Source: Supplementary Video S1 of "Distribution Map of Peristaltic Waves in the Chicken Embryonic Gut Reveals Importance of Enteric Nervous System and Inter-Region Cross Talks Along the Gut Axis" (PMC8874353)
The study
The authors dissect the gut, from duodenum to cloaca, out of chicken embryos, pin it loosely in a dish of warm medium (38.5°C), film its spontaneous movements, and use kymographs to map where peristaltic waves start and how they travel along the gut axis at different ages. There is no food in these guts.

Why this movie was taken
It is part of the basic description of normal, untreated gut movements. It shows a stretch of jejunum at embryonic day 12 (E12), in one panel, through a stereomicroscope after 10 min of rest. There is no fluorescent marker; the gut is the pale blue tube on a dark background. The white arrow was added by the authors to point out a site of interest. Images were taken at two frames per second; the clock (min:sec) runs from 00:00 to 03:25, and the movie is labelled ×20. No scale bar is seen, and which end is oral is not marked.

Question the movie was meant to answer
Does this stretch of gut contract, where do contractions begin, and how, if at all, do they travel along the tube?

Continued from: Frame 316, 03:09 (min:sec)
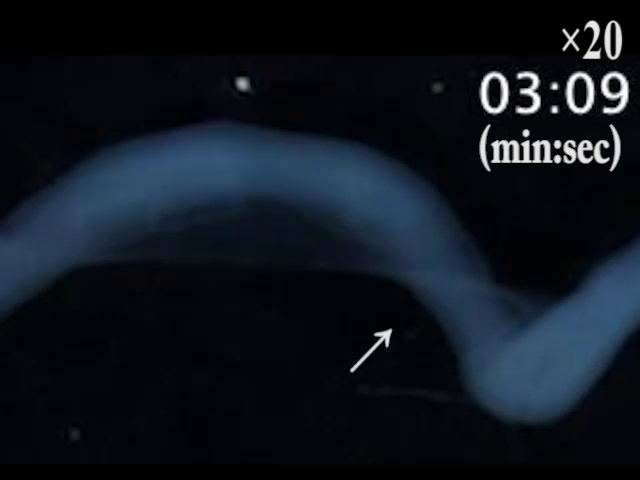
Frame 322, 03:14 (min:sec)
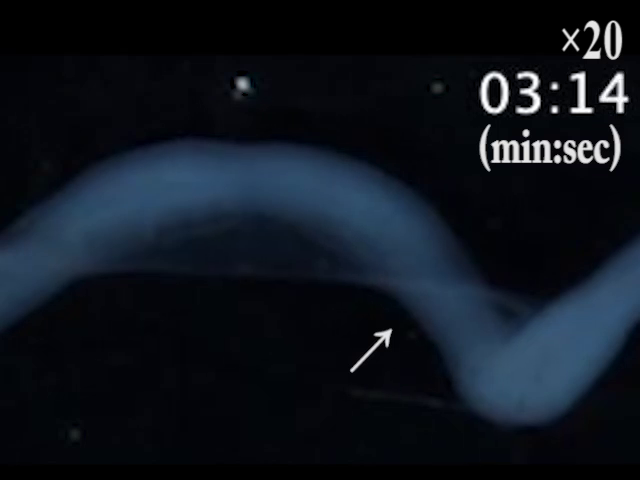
The third contraction ring continues through the circular muscle on the arch's far side, with relaxation probably following in its wake. The wide-to-slim shoulder moves away from the arrowed site by about half a tube width in 5 s, close to its earlier pace, while the mesentery's far attachment shifts mainly downward with the gut. The shallow dip behind it becomes clearer by 03:14, and the arrow-side crest becomes more evenly rounded. The second wave opened a similar dip here at about 02:06, so the repeat timing again matches the start interval. The outer wall at the dip sinks only slightly more than the inner wall, so the ring is shallow and bending contributes.

The arch keeps sinking, while the kink shifts slightly toward the arrow. The arrowed site widens to about its resting calibre, so its muscle has probably relaxed some 35 s after it began to contract, although the sinking arch may exaggerate this; just above the kink the limb is still slim. Beyond the kink, the wall looks straight because the front has passed, but the gut beside the edge of view is still narrow, so contracted muscle is still there. No new notch forms.

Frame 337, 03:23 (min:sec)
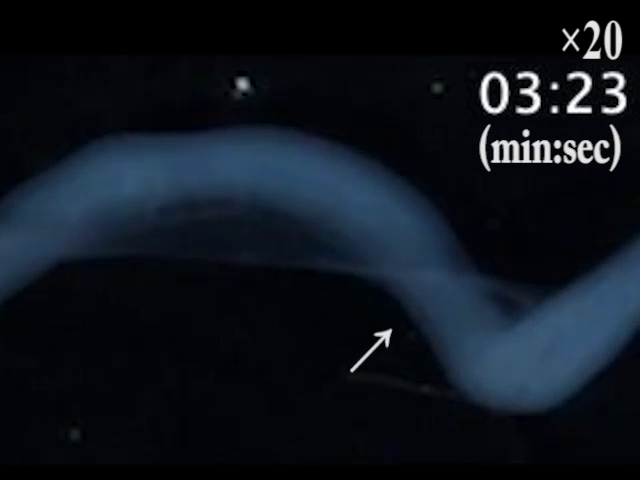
The third contraction ring is moving down the far side of the arch, as circular muscle ahead is recruited and muscle behind probably relaxes. The unrecruited shoulder retreats from the arrowed site by about one tube width in 9 s, while the mesentery's far attachment shifts only about a quarter as far, so the ring is again crossing tissue. The dip follows it and broadens, and the arrow-side crest stands rounded and full behind.

The arch stops sinking by about 03:17 and rises mainly after 03:20, with a smaller lift at the kink. The first two waves ended their crossing the same way, so wave passage and relaxation probably change the pull along the loosely pinned gut.

No new waist forms at the arrow or beyond the kink, as expected only about 45 s into a roughly 70 s cycle. This stretch therefore contracts spontaneously from a recurrent site, and its waves spread both ways. A second place, beyond the kink, has narrowed within a few seconds of the arrowed site each time, too soon for the slow wave to have carried the signal there. Whether muscle or interstitial cells set the rhythm, and what keeps the two places in step, remains unresolved.

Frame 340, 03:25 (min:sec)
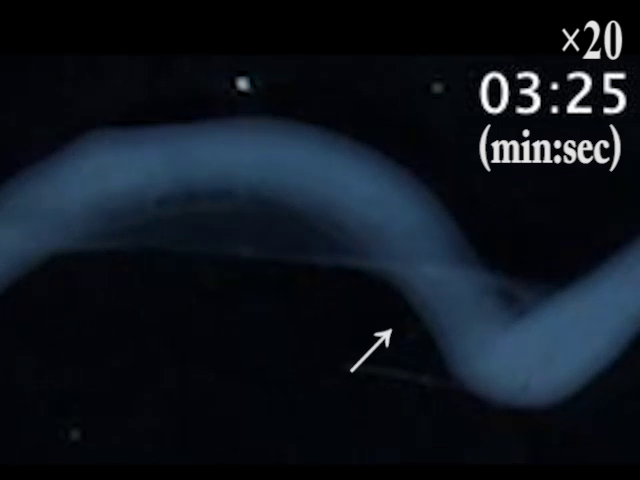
The third contraction ring stays on the arch's far side, with no clear further advance through the circular muscle in these 2 s. The unrecruited shoulder shifts slightly away from the arrowed site, but the mesentery's far attachment shifts by a similar amount, so pull on the gut could explain it. The dip behind the shoulder flattens into a gentle slope toward the still-full crest. Rising and tilting of the arch could produce this without the muscle relaxing.

The arch and mesentery rise again, the kink by about half as much, with little change in calibre. The earlier waves were also followed by lifting at this stage, so tension along the loosely pinned gut is probably still readjusting after the wave crossed the crest.

The arrowed limb forms no new waist and the limb beyond the kink no notch, as expected between contractions. The movie thus ends mid-cycle, after three starts at the arrowed site about 70 s apart; whether a fourth follows is not seen.

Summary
This embryonic jejunum contracts without food, as rings of circular smooth muscle shorten, recruit their neighbours and relax. In other work, waves in younger chick gut persist when nerves are silenced (PMC5319669) and E12 waves are thought to be largely myogenic (PMC9465477); calcium, voltage and nerve activity are not visible here. At 00:00 a shallow step on the arch's far limb was probably the tail of an earlier wave. The arrowed limb then narrowed three times, from about 00:21, 01:31 and 02:39, close to 70 s apart. Each time, one front climbed onto the crest and crossed the arch at about a tenth of a tube width per second, while a second descended toward the kink, less clearly in the first cycle. The ring narrowed the arch by 15 to 20%, and the crest regained half of that within roughly 10 to 20 s, so muscle relaxed in the wake. The first two rings slowed on the far limb and faded near the edge of view; the third was still there at 03:25. Gut beyond the kink also narrowed in each cycle, from a notch that formed within a few seconds of the arrowed start and travelled outward until it left the view. The loosely pinned loop sank and rose in step with the waves.

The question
The movie answers partly. This stretch clearly contracts, and contractions begin repeatedly in the arrowed limb: waists form there at 00:26, 01:45 and 02:43 with no front entering from the arch beforehand. They travel both ways. Spread over the arch is clear (00:35 to 01:06, 01:54 to 02:11, 02:55 to 03:23), because the shoulder moves farther than the mesentery's attachment. Spread toward the kink is best seen at 01:45 to 01:54 and 02:49 to 03:07. The contraction beyond the kink probably has its own start, because its notch appears (about 00:30, 01:33, 02:43) while the descending front is still far short of it; passage around the fold is never seen. Oral and anal directions, absolute speed and the pacemaker cells cannot be determined.

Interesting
First, two places fire almost together in all three cycles, too close in time for the slow wave to link them. They may share a period by chance, be coupled by a faster electrical or mechanical signal, or be kept in step by repeated resetting. In a model of this gut, a site that fired first tends to fire again because it has rested longest, with no pacemaker cell needed (PMC9465477); in chick caecum, regions with a faster rhythm dominate slower neighbours (PMC11903454). I am fairly sure of the timing, but folding could shape the notch. Cutting the gut at the kink and comparing rhythms, with calcium imaging, would test this. It would also show whether fronts from the two sites meet and cancel inside the fold, as colliding waves do in younger chick gut (PMC5319669).

Second, the first two waves slow to roughly half their pace on the arch's far limb (01:06 to 01:22, 02:11 to 02:34). This could reflect weaker gap-junction coupling or less excitable muscle. Confidence is low to moderate, because bending distorts speed. Kymographs along the gut's midline in straightened gut, then connexin staining or gap-junction block, would help.

Third, the loop sinks quickly at one phase of every cycle (about 00:53, 02:00 and 03:09), when the arch front passes the top, the arrowed site refills and the outer front leaves the view. Circular contraction lengthens chick gut as it thins it (PMC8206791), and longitudinal muscle is barely formed at this age (PMC12680748), so changing segment length may move the loop, and stretch might influence the next contraction. The coincidence is fairly sure, its cause is not. Holding gut length fixed while measuring force would test it.

